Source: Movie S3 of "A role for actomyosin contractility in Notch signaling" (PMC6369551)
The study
The authors ask whether forces from actin and non-muscle myosin II play a part in Notch-Delta signalling between cells. They use the pupal notum (dorsal thorax epithelium) of Drosophila, where cells touch through lateral contacts and through long actin-rich protrusions on their basal side, and also cultured fly cells.

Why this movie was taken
It is part of the description of the basal protrusions across the tissue. A living notum was dissected from the pupa and cultured in Clone8 medium. The filamentous actin marker LifeAct-Ruby is expressed under pnr-GAL4, in both signal-sending and signal-receiving cells; it is shown in greyscale, brighter where there is more filamentous actin. The caption mentions no drug or myosin perturbation. There is one panel, a single z-plane at the basal surface. The clock is in minutes:seconds and runs from 00:00 to 23:50; 144 frames, so about 10 s apart. Scale bar (white, top right of the first frame) 10 µm.

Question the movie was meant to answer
How are the basal protrusions of the notum epithelium arranged, and what, if anything, changes in them over time?

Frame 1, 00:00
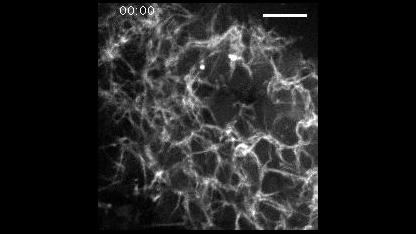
The notum is a single-layered epithelium whose cells meet at lateral contacts and also send actin-rich protrusions from their basal side. From other work, these protrusions let cells about two to three cell diameters apart touch (PMC10511103), so Delta on a signal-sending cell could engage Notch on a distant receiver. Pulling on bound Notch is thought to expose its cleavage site (PMC4537882), so actin and myosin II could matter by shaping the protrusions and by supplying force. This unperturbed explant asks how the protrusions are arranged and whether they are stable or continually rebuilt; LifeAct reports filamentous actin, not Notch activity or tension.

At the start, the basal surface is already an extensive F-actin web. On one side of the tissue, fine filaments cross and overlap so densely that no protrusion can be assigned to its parent cell. Elsewhere, thicker bundles enclose actin-poor areas about 3–8 µm across, probably cell bodies or basal footprints bordered by cortex and neighbouring protrusions. Between these regions, a broad area holds only sparse actin, with branched processes reaching into it. Because one flat plane cuts a curved tissue, these differences may partly reflect depth. Very bright knots mark concentrated actin, perhaps where protrusions converge. One frame cannot show which structures are growing, retracting or stable.

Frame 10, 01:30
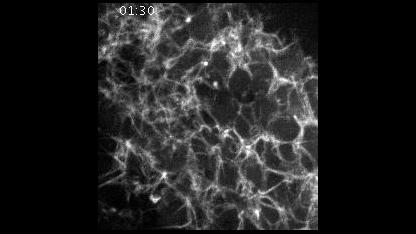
The basal actin network is being continually rebuilt, at different rates in different places. In the dense web, fine filaments appear, fade and re-angle within tens of seconds, so few can be followed throughout, whereas many thicker bundles and their junctions remain recognisable. This suggests rapid actin assembly and disassembly around a longer-lived framework, although protrusions sliding or moving through the plane would look similar.

Actin concentrations also reorganise. The bright patch at the upper edge of the sparse area disperses, while a looped knot below that area becomes a compact node with radiating bundles. Near the sparse left margin, a new node gradually brightens as an older neighbour persists. Myosin II could gather filaments into such nodes, but LifeAct cannot show that.

Thin outlines now reveal rounded actin-poor profiles about 5–7 µm wide within and beside the sparse area, so it is probably at least partly occupied by cells rather than being an empty gap. A slight focal shift may have helped expose them.

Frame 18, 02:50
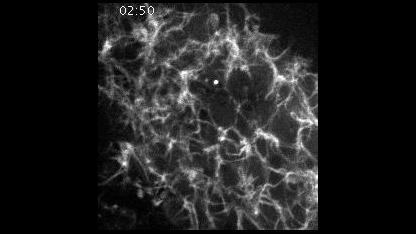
The epithelium keeps its coarse basal layout while some protrusions and cortical bundles are rebuilt within about a minute. Along the border between the dense web and the sparse area, parallel processes that had reached toward the sparse side shorten or fold back between 01:40 and 02:20. F-actin collects at their web-side end as a bright vertical bundle with nodes, as expected if protrusions retract and their filaments are gathered, probably with myosin II's help. Loss from the plane is an alternative.

Near the right edge, a rounded cell profile becomes angular: its thick outer bundle kinks by 02:10, then separates into a short bar and an arc around a neighbouring profile. Part of its lower border thins, suggesting local loss or redistribution of cortical actin.

A compact actin punctum brightens sharply by 02:20 and then stays almost in place. A second punctum had approached, so they may have merged; a protrusion seen end-on is also possible. Meanwhile, the paired rounded profiles nearby persist, so turnover is local rather than tissue-wide.

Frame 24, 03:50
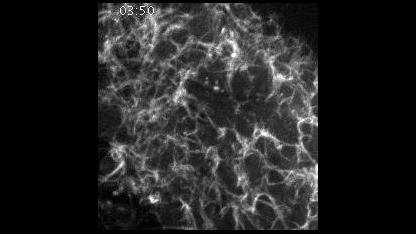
The basal network keeps dismantling some F-actin concentrations while rebuilding bundles elsewhere. Below the sparse area, the curved bundles linking the two bright nodes disappear by about 03:20, and the nodes thin, leaving rounded, actin-poor profiles. Such nodes therefore seem to be temporary gathering points, probably lost through disassembly or filament release. The gathered bundle at the web border also loses its upper node and becomes more oblique.

Other structures consolidate. Near the right edge, the separated bar and arc rejoin into an angular outline, and near the lower edge, straight bundles give way to a thick arch. At the left margin, the outward process persists, while a second process appears beneath its node around 03:10 and then fades.

The bright punctum gains a companion at 03:10, then dims abruptly by 03:50 into several faint spots. This weakens the idea of a stable end-on protrusion; small mobile actin structures are more likely, though departure from the plane is possible. Wider shifts in fine texture may partly reflect focus.

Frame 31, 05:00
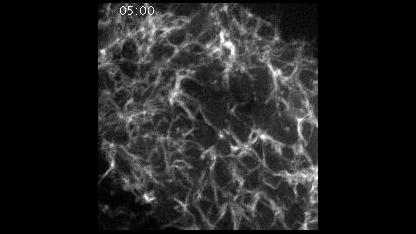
The basal network is condensing loose F-actin into straighter bundles. At the border of the dense web, the diffuse oblique bundle sharpens by 04:40 into a compact node with a thick strut running alongside the sparse area. Below that area, a grainy patch gives way to straight bundles meeting at a node, so a gathering point has re-formed near where earlier ones dissolved. Filament bundling, perhaps with myosin pulling, would produce both changes; slight refocusing could add to the sharpness.

Elsewhere actin disperses. The looped node at the left margin unravels between 04:00 and 04:40, leaving its outward process thinner and rooted in a slender fork, so the process can outlast the node. The arch near the lower edge becomes angular and frayed.

Within the web, one thin, nearly vertical filament persists from about 04:00, so some fine protrusions last at least a minute. The punctum flares again at 04:10–04:20 and is faint by 04:40, consistent with brief actin bursts or passage through the plane.

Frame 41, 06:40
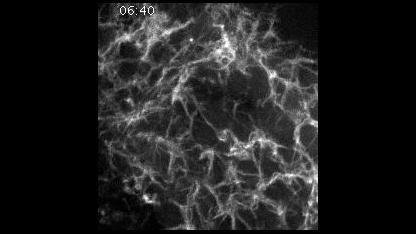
The basal network is joining short, loose actin processes into long continuous bundles. Near the lower right, a thin, slack process hanging beside a thick bundle kinks at 05:20–05:50. It is then drawn into line with that bundle, so that by 06:10 a thick, arched cable reaches the foot of two converging struts, and it remains there at 06:40. Zippering of neighbouring filaments by crosslinkers, with myosin II taking up slack, is a plausible cause, but tension is not measured here. The paired struts last throughout, and a fine cross-filament meeting them persists from about 05:20, so some thin links endure for over a minute.

Along the dense web's border, oblique filaments align by 06:10 into a strand linking the border strut to the bright patch above, whose hooked actin reshapes into a small ring. The angular cell at the right edge rounds and widens.

The left-margin process, which had outlasted its node, is gone by 06:40, through retraction or departure from the plane.

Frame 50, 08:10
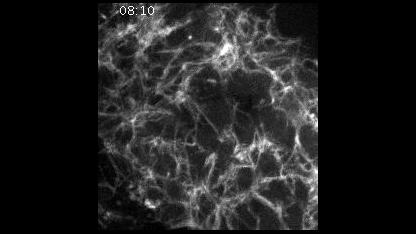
The network is swapping individual links while keeping its main cables. The fine cross-filament meeting the paired struts tilts, shortens by 07:10, and is wavy by 07:20–07:40, as if slack. By 08:00 a straighter, thicker bar meets the struts at the same junction, while the segment below that junction fades. Together with a grainy bundle alongside, the bar now borders a rounded actin-poor profile, probably a cell's basal footprint. Filament reattachment and bundling, perhaps tightened by myosin II, could explain this; movement through the plane could also contribute.

The arched cable persists, and a loose bundle leaving its foot condenses into a straight, thick arm by 07:40. A hooked process nearby tilts and its hook narrows, yet it lasts throughout, as does the long diagonal process crossing the edge of the sparse area. Some protrusions therefore outlive their surroundings.

Elsewhere the border strut's compact node loosens. At the right-edge cell, the arc joining the bundle above it to the bundle along its side thins into grainy actin by 08:10. The two parts survive separately: the upper one brightens into a thick oblique bundle, and the side one tightens into a forked, spindle-like bundle, so this cell's cortical or protrusion actin is divided rather than lost.

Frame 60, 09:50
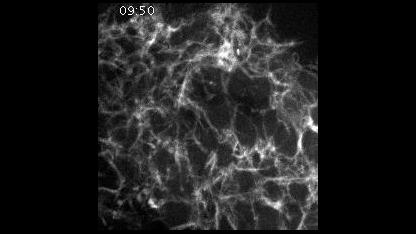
The basal network is partitioning and straightening: new links cross actin-poor spaces while older cables are pulled or rebuilt into line. Beneath the arched cable, a process drops from the cable's midpoint by 08:40 and divides one broad space into two rounded profiles by 09:20. These are probably two cell footprints bordered by a newly assembled protrusion or cortex, though a process entering the plane would look the same. The cable flattens into a nearly straight bar by 09:50, and the thick arm below bends into a cup around one profile.

The bar at the struts' foot thickens and breaks up around 09:00, then is replaced by a thin, straight one by 09:50, so this junction is rebuilt repeatedly. The profile between bar and cable is lost as grainy actin fills in beside it.

Along the dense web's border, loose filaments condense again into a straight strut by 09:20, while long parallel processes farther into the web are lost. The forked bundle's stem beside the right-edge cell persists as its legs blur into fine mesh. Myosin II could tighten such bundles, but LifeAct cannot show it.

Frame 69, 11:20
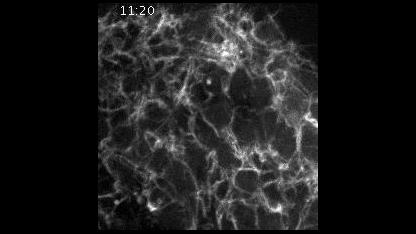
The basal network is shifting from straight cables toward closed, rounded outlines. The bar at the struts' foot persists, and by 11:00–11:20 curved actin joins its ends, so it becomes the upper edge of a ring around one actin-poor profile, probably a cell footprint. Meanwhile the long cable beside it loses its straight, continuous form and gives way to curved borders, so even a cable lasting minutes can be dismantled. The cup below remains.

In the dense web, the strand linking the border strut to the bright patch breaks up by 10:40, and parallel bundles outline an elongated profile beside it. The strut then frays and broadens at its base, as if crosslinking or tension were relaxing. Outlines sharpen in several places, including a small ring near the upper right, so a slight shift in depth may contribute.

Below the web, loose bundles give way to one long, smooth arc by 11:20. The long outward process at the upper right is lost, while a punctum in the sparse area brightens steadily, suggesting local actin assembly or entry into the plane.

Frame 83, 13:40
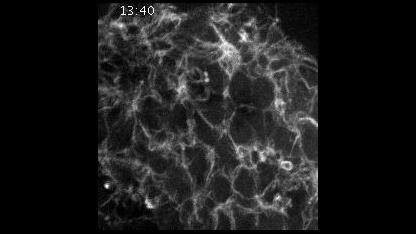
The basal network is bridging actin-poor spaces with fine processes while gathering F-actin into compact foci. In the sparse area, a short hooked process lengthens from 11:30 into an angled link that nearly reaches a small node opposite by 12:10. It outlines a rounded profile about 7–8 µm wide, probably a cell footprint, then buckles away from that node into a curved loop by 13:20. The dense web's border strut shortens and fades from about 12:50 as actin concentrates at its base, and a second curved process arches out beside it. The two loops reach the bright punctum or lie close to it. That punctum gained a partner by about 12:00, and the pair persists to 13:40, so these spots can outlast the brief flares seen earlier; they may mark protrusion tips or contacts.

The bright patch above condenses into a tapered mass with a thick, straight strut, as bundling or myosin-driven gathering could produce.

Near the long cable, a bright patch hollows out into a small actin ring about 2–3 µm across, clearly closed by about 12:20 and lasting to 13:40, perhaps an actin-coated vesicle or a protrusion cut across. The right-edge cell's kinked bundle opens into a smooth arch while the thick stem beside it thins, and the cup below breaks up, so cortical actin is also being remodelled.

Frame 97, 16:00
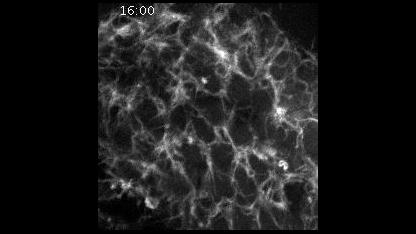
The basal network keeps releasing F-actin from one gathering point while concentrating it at another. The tapered mass loses its mesh-like lower part from 14:30 to 15:40, leaving a narrower oblique band. Beside it, a smooth U-shaped bundle now borders an elongated profile, probably a cell footprint. Farther right, grainy actin condenses from about 14:50 into a bright node with a continuous cable above it; myosin-driven gathering could explain this, though new assembly would look similar.

Of the two fine loops at the dense web's base, the upper collapses into a short hook by 14:30. The lower is not lost: it flattens and thins around 15:00, meets the small node opposite by about 15:20 and is a nearly straight bridge by 15:40. A slack process can thus apparently be reused as a link, by straightening or by tip growth. The paired puncta become one spot by 14:00, which outlasts the upper loop, weakening the idea that it marked that loop's tip.

The small actin ring opens into a horseshoe at 14:50 and stays curled, making a simple closed actin-coated vesicle less likely. Below it, where the cup broke up, a hole about 3–4 µm wide opens by 16:00 and becomes darker than ordinary actin-poor profiles. It may be a gap between basal footprints or a cell withdrawing from this plane. The right-edge cell's thick arch also thins.

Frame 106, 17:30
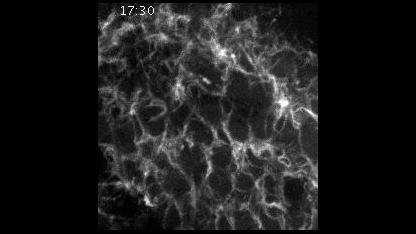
The basal network is compacting F-actin into a tight hub, from which processes now radiate. The node beside the right-hand cells is stretched along its cable until about 16:40, then draws up toward the cable and becomes compact by 17:00–17:20. Meanwhile its oblique link to the hanging process nearby breaks up, and several leg-like processes, including a narrow loop, appear below it. Myosin-driven contraction pulling attached filaments taut would fit, as would assembly of new protrusions from the hub; LifeAct cannot separate them. The hanging process itself shortens into a knot, leaving a fine strand below it by 17:00–17:30.

In the adjacent actin-poor area, the fine arched cross-link fades between 16:50 and 17:20, while a thin upright process from the band below strengthens by 17:10 and is still present at 17:30, so bridging is again exchanged. The horseshoe unrolls into a flattened arc, then becomes a thin-walled oval by 17:20. This reclosure makes a flexible curled protrusion or a closing membrane cup plausible, so a vesicle cannot be excluded.

Within the dense web, a V-shaped process rounds into a lasting hook. Higher up, the U-shaped bundle is replaced by straight oblique struts.

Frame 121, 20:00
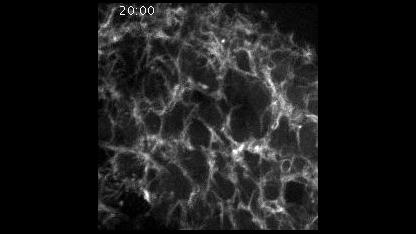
The basal network is loosening its tight hub: F-actin that had gathered there begins to spread by about 17:50, forms a broad mesh and, by 20:00, an oblique band. Release of crosslinks or contraction would fit, as would filament turnover. The narrow loop below it is lost by about 18:20–18:30, but one thick process emerges by 18:40 and lengthens to a bright tip by 19:40, so a protrusion can extend while its parent gathering point disperses. Beside it, a diffusely filled patch under the right-edge arch, already faint at 17:30, becomes a distinct rounded profile by 18:20–19:10 and takes in the thick upper part of the hanging process; it may be cortex seen face-on or a small bulge, and then becomes a mesh. The fine strand below it stays in place throughout, so some thin processes last minutes.

In the adjacent actin-poor area, the upright bridging process is lost by about 18:20, leaving one broad rounded space. Above it, oblique struts close around a small profile by 19:10. A bright punctum leaves the edge of the tapered mass and travels about 4 µm outward by 18:10, roughly 0.1 µm/s, then nearly halts, as a mobile actin structure might.

The dense web's lasting hook disappears after 18:40 as its filaments are remodelled into cell-like outlines. A long oblique cable consolidates below by 19:40. The small curled structure becomes a round, closed ring, keeping a vesicle or cross-cut protrusion plausible.

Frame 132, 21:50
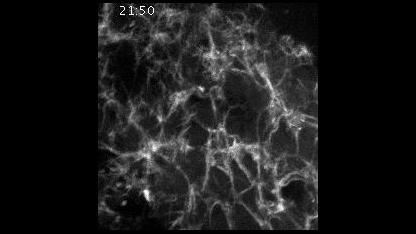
The basal network is resolving F-actin mesh into discrete straight struts while a gap opens in the dense web. Below the bright transverse band bordering the broad rounded space, loose actin sharpens between 20:20 and 21:50 into several processes fanning downward, one oblique and double-stranded. Bundling by crosslinkers, perhaps with myosin II pulling, would fit, though focus could contribute. A short link across their lower ends persists while swinging from steep to shallow, so a protrusion can stay attached while its anchor points are repositioned. Beside the band, a narrow loop widens into a ladder of filaments by 21:30.

In the outer part of the dense web, fine filaments clear from about 20:30, leaving by 21:30 an elongated hole about 12 µm long and almost as dark as the space outside the tissue. The web may be retracting or pulling apart there, or the tissue may be leaving this plane.

The small closed ring narrows, tilts and is lost among wavy filaments by about 21:10–21:30. This favours a flexible actin loop over a stable vesicle, although vesicle actin could also disassemble.

The former hub's thick process thins into a wavy border. In the sparse area, an existing oblique process swings upright between 20:40 and 21:10 and persists. Above it, the punctum that had halted moves outward again, about 3–4 µm between 21:10 and 21:40, and is out of view at 21:50, consistent with a mobile actin structure.

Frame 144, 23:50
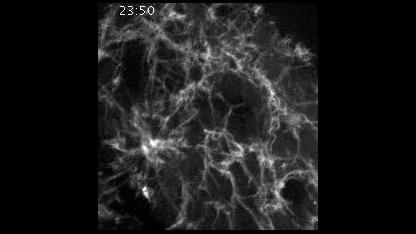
The basal network ends the movie still exchanging protrusions, with F-actin again gathering into a hub. Toward the tissue margin on the dense-web side, where several cables converge, loose actin condenses from about 21:50 into an aster that is brightest at 22:30–23:00, with processes radiating outward; its core then loosens. A small node linked to it brightens in parallel, then by 23:30 draws out into a strand. Myosin-driven gathering followed by release would fit, as would a local burst of assembly. The hole in the nearby web narrows but stays open.

Around the broad actin-poor space, a hanging process joins the end of the neighbouring oblique bundle by about 22:30, curves downward, then thins and shifts by 23:50. From the opposite border, a curved process straightens into a Y-shaped branch by 23:30. The two reach toward each other but do not visibly join. Above, the straight strut frays into a looped mesh that rounds the border. A bright punctum reappears at 22:00 on an upright strand near where the mobile one vanished, and again moves outward, so that loss was probably not disassembly.

Over 24 minutes, most fine filaments change within tens of seconds, but some processes last: the short link below the band has held since 20:00 and the fine strand beside the right-edge cell since about 17:00. Whether myosin drives the turnover needs perturbation.

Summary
The notum epithelium keeps a web of F-actin-rich protrusions and cortical bundles on its basal side, and rebuilds it continually. At 00:00 a dense web, a sparse area and thicker bundles around actin-poor profiles (probably cell footprints) are already present. Fine texture loses about half of its frame-to-frame similarity in roughly 45 s and nearly all of it within 5 min. The coarse layout lasts longer, but is only partly preserved at 23:50. Some thin processes endure: a fine strand beside the right-edge cell lasts from about 17:00 to the end, and a short link from 20:00 to the end swings without detaching. Loose actin repeatedly condenses into struts or cables (04:40, 06:10, 09:20), and cables give way to curved borders (11:20). Bridges across actin-poor spaces are rebuilt or reused; one slack process straightens into a bridge between 13:40 and 15:40. F-actin also gathers into hubs that disperse: one is compact at 17:00–17:20 and spreads from about 17:50, and an aster is brightest at 22:30–23:00 before its core loosens. Dark holes open among the cells after about 14:50 and in the outer dense web by 21:30. Assembly, crosslinking and myosin II pulling could all contribute. From other work, such protrusions let cells two to three diameters apart touch (PMC10511103); signalling is not measured here.

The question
The movie answers this partly. The protrusions form an overlapping, branched network, dense on one side and bordering actin-poor profiles elsewhere, with processes reaching into a sparse area (00:00, 05:00). By 23:50 the outer dense web has partly cleared and actin has gathered in an aster nearer the margin. Individual links extend, re-angle, join and disappear, and hubs form and disperse, within a longer-lived layout. In other work on the notum, labelled single-cell filopodia lasted about 500 s on average (PMC3104346), so some losses within tens of seconds here are probably movement in depth or rearrangement within the web rather than whole-protrusion retraction. LifeAct labels both sender and receiver cells, so the movie cannot assign most protrusions to a parent cell, measure their full reach or show who touches whom. It does not test myosin II, force or Notch activation.

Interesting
1. Actin hubs form and disperse within minutes (16:00–20:00, 21:50–23:50). They may be contractile gathering points that reposition protrusions. The cycle is clear, contraction uncertain. In the study's control movie of a singly labelled sensory precursor cell, bright actin foci also appear on one cell's basal side, so a hub need not involve several cells. Imaging tagged myosin II with LifeAct, then cutting attached bundles by laser or inhibiting Rho kinase, would test this.

2. Compact bright spots outlast the filaments around them. One at the tissue margin is present throughout the movie, dimming at times and wandering only a few micrometres. A spot in the sparse area, at times doubled, can be followed from about 11:00 to 22:50, and by 21:00 sits at the end of an oblique bundle. Another instead moves about 4 µm within a minute (17:20–18:10). They could be anchors, protrusion tips or actin-coated vesicles. Persistence of the sites is clear, but that each is one structure is less sure. Photobleaching, with adhesion, membrane and endocytic markers in z-stacks, would help.

3. A small curled structure changes from ring (12:20) to horseshoe (14:50), oval (17:20) and ring (20:00), and is lost by about 21:30. It may be a flexible protrusion or a membrane cup. The shape changes are fairly clear if it is one object; its identity is a guess. Fast z-stacks with membrane and endocytic markers would distinguish these.

